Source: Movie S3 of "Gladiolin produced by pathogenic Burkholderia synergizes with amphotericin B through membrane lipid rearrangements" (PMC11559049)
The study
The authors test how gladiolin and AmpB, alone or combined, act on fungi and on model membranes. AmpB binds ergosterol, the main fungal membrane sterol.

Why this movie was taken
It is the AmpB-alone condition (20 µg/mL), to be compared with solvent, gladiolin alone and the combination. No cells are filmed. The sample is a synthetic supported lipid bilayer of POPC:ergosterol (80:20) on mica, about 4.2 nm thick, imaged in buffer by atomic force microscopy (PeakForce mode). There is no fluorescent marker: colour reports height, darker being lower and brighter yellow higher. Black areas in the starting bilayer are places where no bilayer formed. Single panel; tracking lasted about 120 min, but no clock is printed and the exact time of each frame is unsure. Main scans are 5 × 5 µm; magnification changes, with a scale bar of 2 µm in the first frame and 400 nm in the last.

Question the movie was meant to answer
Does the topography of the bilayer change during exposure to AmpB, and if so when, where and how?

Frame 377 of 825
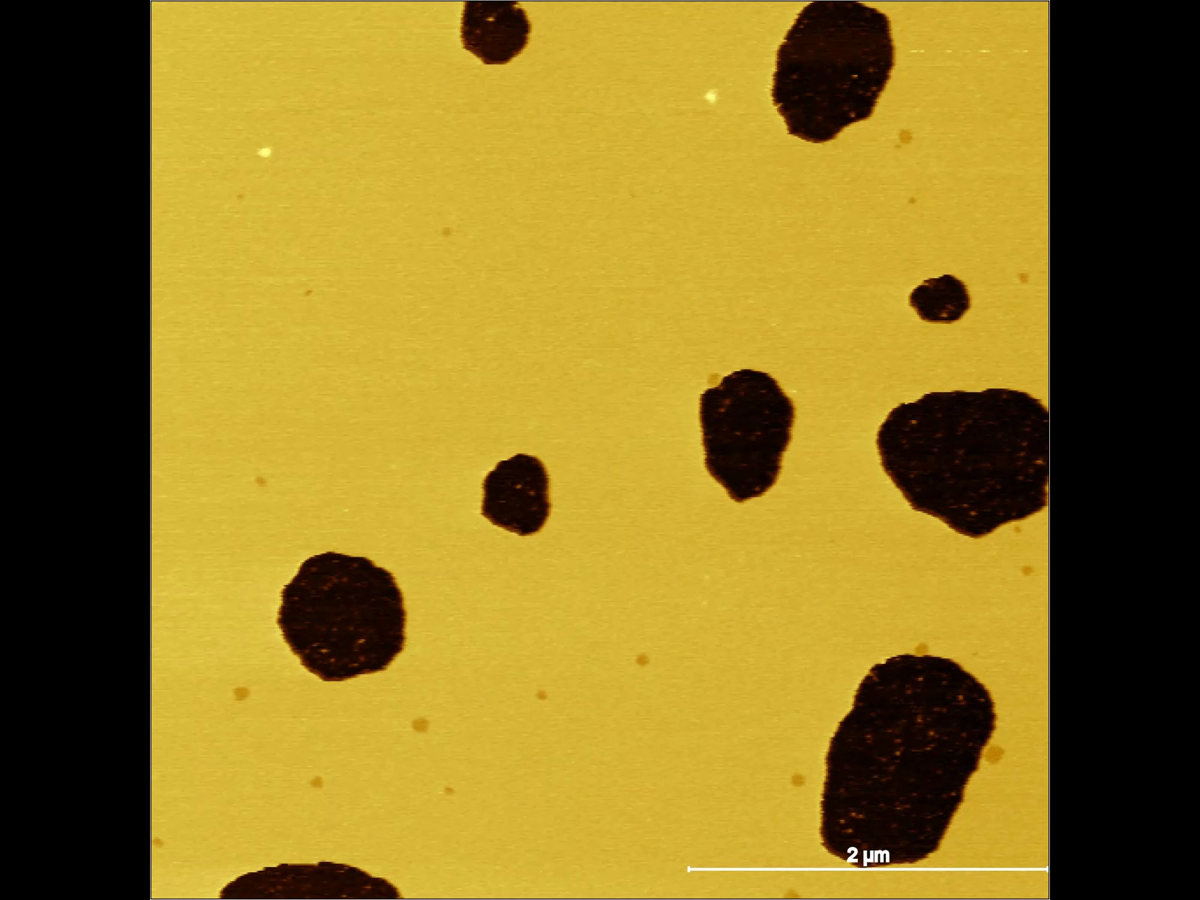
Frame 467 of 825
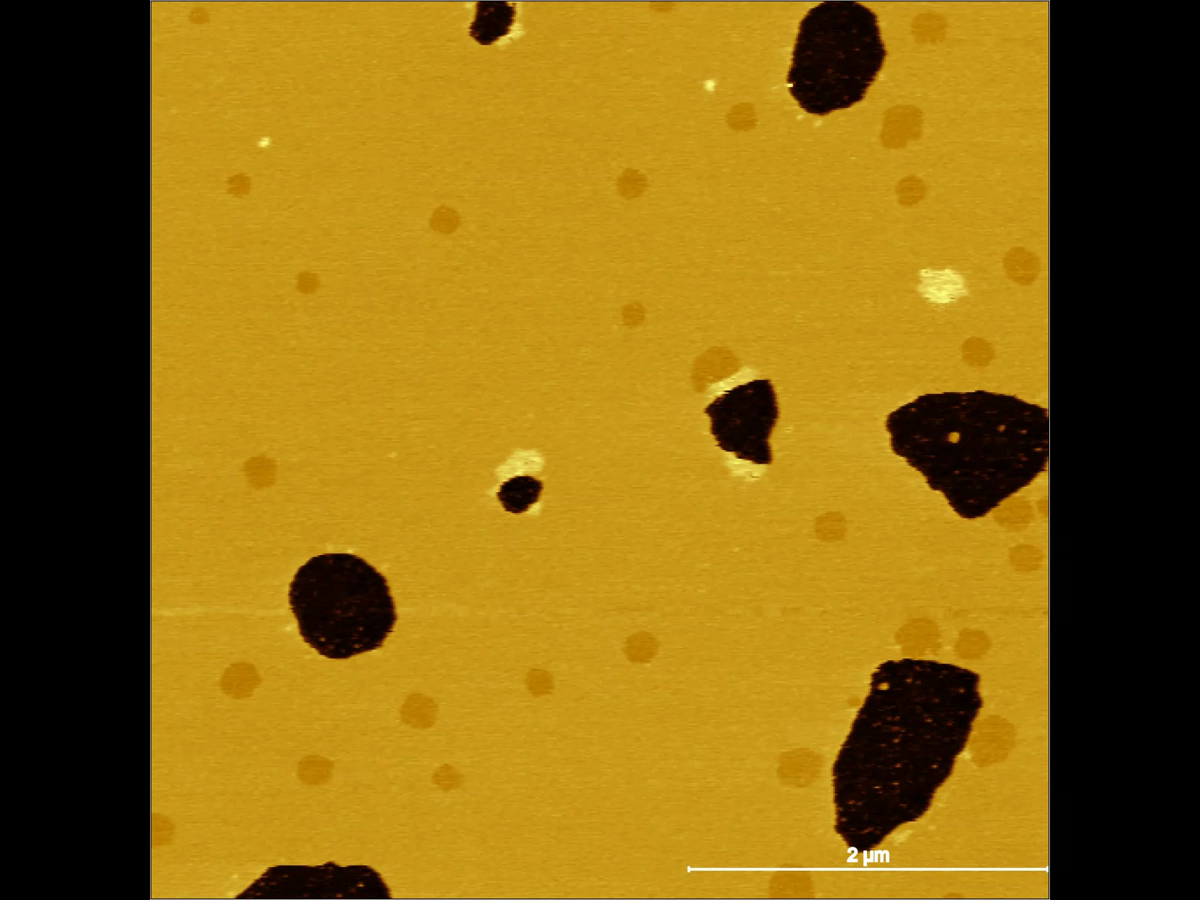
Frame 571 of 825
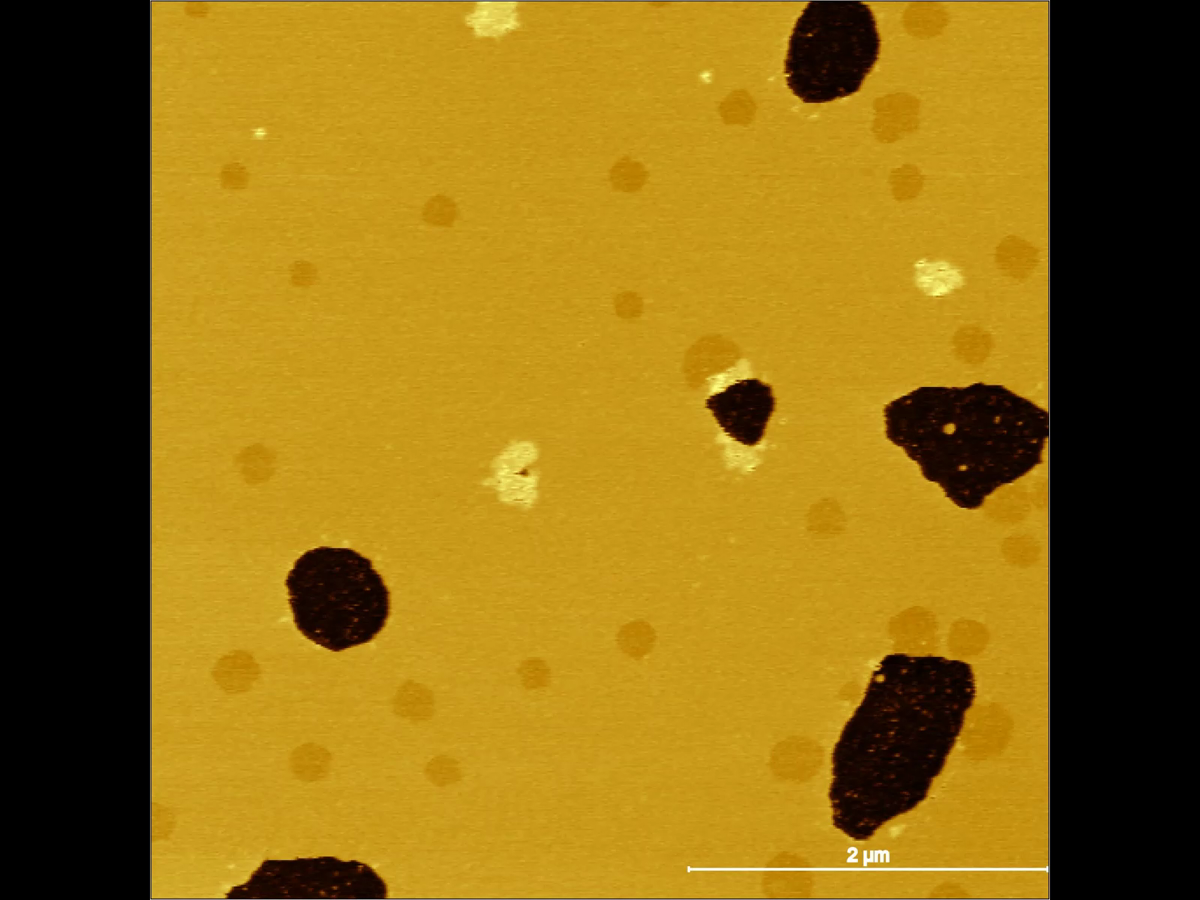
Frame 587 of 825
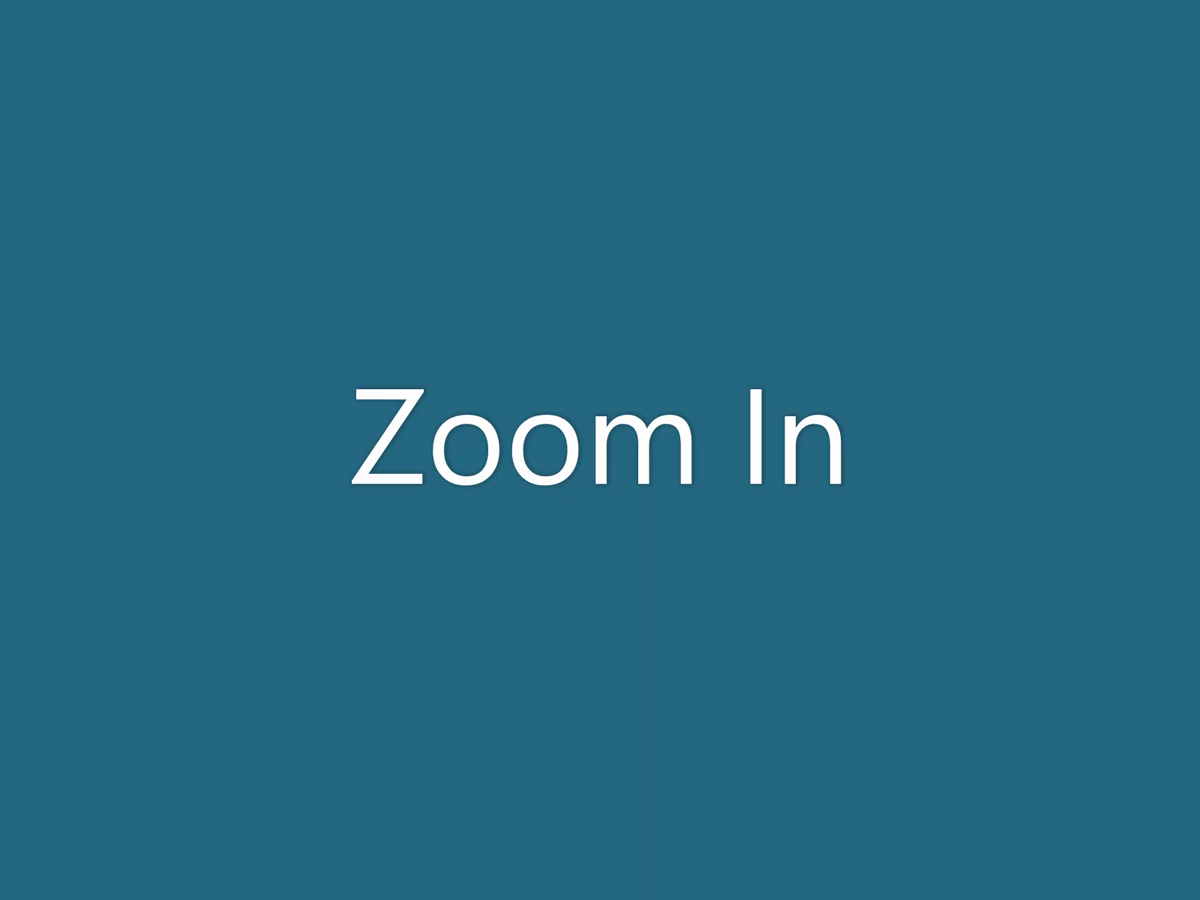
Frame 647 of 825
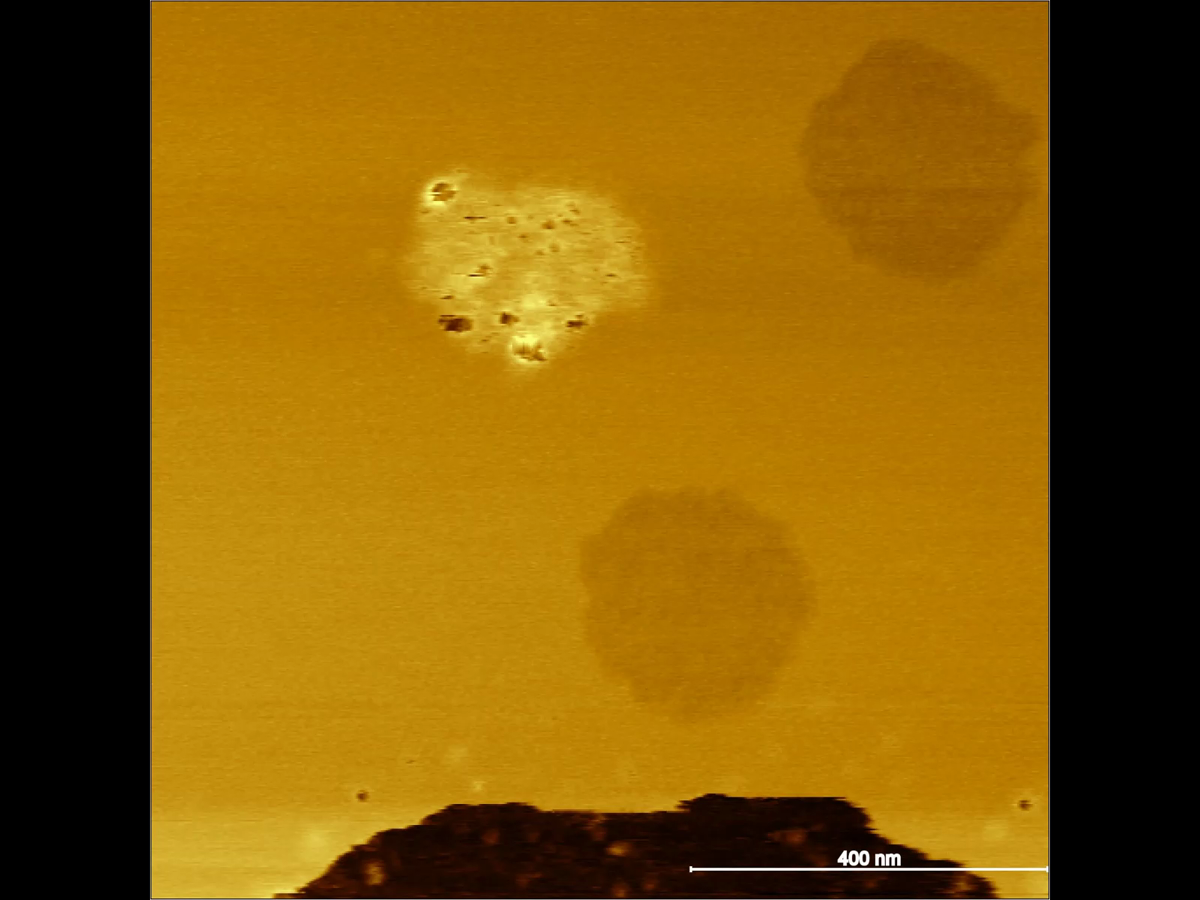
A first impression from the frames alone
Raised material enters several separate gaps almost together, smallest first. Seen: at frame 450 these gaps are still open without raised infill. By frame 467 the small right-hand gap is completely replaced by raised material, and pieces have appeared in the gap left of the central one, the central gap and the upper-edge gap. Two of these are then almost filled by frames 493-515. The round gap and larger gaps stay open. Gaps micrometres apart changing within about one or two scans, after a long exposure without infill, suggests a common trigger. Inference: an AmpB-sterol-lipid assembly may form once gaps are small enough, or membrane may cover trapped material. Filling from mica to above bilayer height needs considerable extra material, more than simple rim advance by a 4.2 nm sheet.

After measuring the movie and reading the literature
Thick, holed drug patches form in membrane gaps
Under amphotericin B, small bare gaps in an ergosterol membrane filled with patches about 1 nm higher than the membrane (5 of 9 gaps in this movie, starting with the smaller ones), and the patch whose tiny holes the movie zooms in on is one of these former gaps.

First, the limits. No test here identifies the raised material or its cause, each condition is one experiment, no measured control gap above pinhole size closed completely, and pinholes that closed in DMSO left bright dots.

A supported membrane normally shrinks a bare gap by creeping in from the rim at its own height. In DMSO a gap of 0.21 um2 shrank to 13% without raised material; 0 of 16 gaps there (pinhole aside) and 0 of 16 under gladiolin were persistently raised.

Under amphotericin B gaps hardly move for about an hour. From about scan 331 rims advance, still flat, and pits appear by about scan 361. Between scans 437 and 451 four gaps acquire material about 0.7-1.1 nm above the bilayer. The small right-hand gap goes from 1,527 open to 1,499 raised pixels in one scan; the left and upper gaps close by scans 481-497; the central gap fills from its poles; four larger ones show only specks. With a pinhole raised eight scans earlier, that is 5 of 9 gaps. By the end 97% of persistent raised pixels lie on former gaps, and no new raised object appeared in intact bilayer. Rescaling each scan to the 4.2 nm step removes the autoscaling change.

The other AmpB movie repeats this: 13 of 13 gaps up to 0.088 um2 became at least partly raised against 0 of 7 larger, and 86% of raised pixels end on former gaps. 'Smallest first' is a trend, not a rule: among the filled gaps rho is 0.60. 'Almost together' does not repeat, so a common trigger is weak. 'Considerable extra material' is weak too: most gain is flat rim advance, and the raised excess is smaller than the pit deficit (derived).

This bears on the paper's result. It reports thickened 'areas of the bilayer' with 5-20 nm holes. Template matching places the zoomed, holed patch on the small right-hand gap (correlation 0.82, next 0.56), which was bare mica at scan 437. Those holes need not be pores opened in existing membrane. Figure 5A stops at 80 min for AmpB alone and does not show this.

My best reading, untested, is a polyene-sterol-lipid phase nucleating at free edges. Neutron work suggested AmpB might fill defects and amphidinol 3 gives a similar pored phase; imaging individual gaps filling is what remains new. Membrane healed over trapped material is the main rival; gap floors show no speckle build-up, but a flat layer is not excluded. In the combination, raised network also appears late between pits, so gaps are not the only site.

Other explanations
1. Membrane healing over trapped material (aggregate, debris or water). For: bright dots at closed DMSO pinholes. Against: the gap floor shows no build-up before infill (0.1-0.4% of pixels over 1 nm above mica in undisturbed scans, 13% in disturbed scan 271, so the measure responds); raised pieces sit at rims of open gaps. A flat adsorbed layer is not excluded, because mica is the height reference. About 0.3.
2. Common trigger. For: four S3 gaps switch between scans 437 and 451. Against: pinhole eight scans earlier; S4 onsets spread over about 11 scans. About 0.15.
3. Sharp size threshold. Against: the 0.35 um2 central gap starts at its poles while large; S4 order is loose (a 0.020 um2 gap filled after two of 0.029 um2). About 0.1.
4. Tip change or autoscaling. Base colour does darken at 451 (0.778 to 0.753), but raised pixels are local to gaps, grow over four scans and persist in the zoom. Below 0.03.
5. Deposition by scanning. S1 and S2 were also scanned repeatedly without whole-gap infill. About 0.05.
Rivals overlap, so they need not sum to one.

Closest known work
Nearest, PMC7762259 (passages read): neutron reflectometry of AmpB on POPC-ergosterol supported bilayers; the authors suggest 'some of the pre-existing defects were filled by AmB or the bilayer expanded during the insertion'; AmpB did not bind clean silicon oxide irreversibly. Ensemble-averaged. Left as new: imaging of individual gaps filling with a raised, holed phase, with size order.
PMC11559049 (source, opened): same raised, holed areas, placed in 'the bilayer'.
PMC5589915 (passages read): amphidinol 3, another antifungal polyene, gives a phase about 0.8 nm higher with about 10 nm pores in sterol bilayers on mica; no gap time course in the passages read.
PMC11089563 (passages read): AmpB in DOPC-ergosterol monolayers, pillars about 3 nm high and 15 nm pores.
PMC12735085 (abstract opening only): peptide Pep-1 attacks POPC patch edges, outcome erosion.
Open-access search only; a paper outside it could report this.

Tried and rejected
Display scaling: rejected after rescaling each scan. Repeated frames: true scans identified. Disturbed scans (S3 391; S1 46 and 226) gave false dips, closures and raised fractions; dropped in a check. A first on/off-gap count for S3 in a check put raised material off the gaps; it skipped scans and so lost the drift registration (even the upper-edge gap counted as off-gap), and was redone on consecutive scans. In S4 the same count gives many off-gap objects in noisy scans (19 at 121 and 9 at 197); requiring persistence leaves mainly dots and edge gaps present before drug. Rho of 0.87 was inflated by ties; 0.60 among filled gaps. Large extra material: the excess above bilayer height is about 0.009 nm averaged over the field, against about 0.02 nm lost to pits; most of the 0.28 nm net gain is ordinary rim advance (derived). S5 and S6 judged by eye.

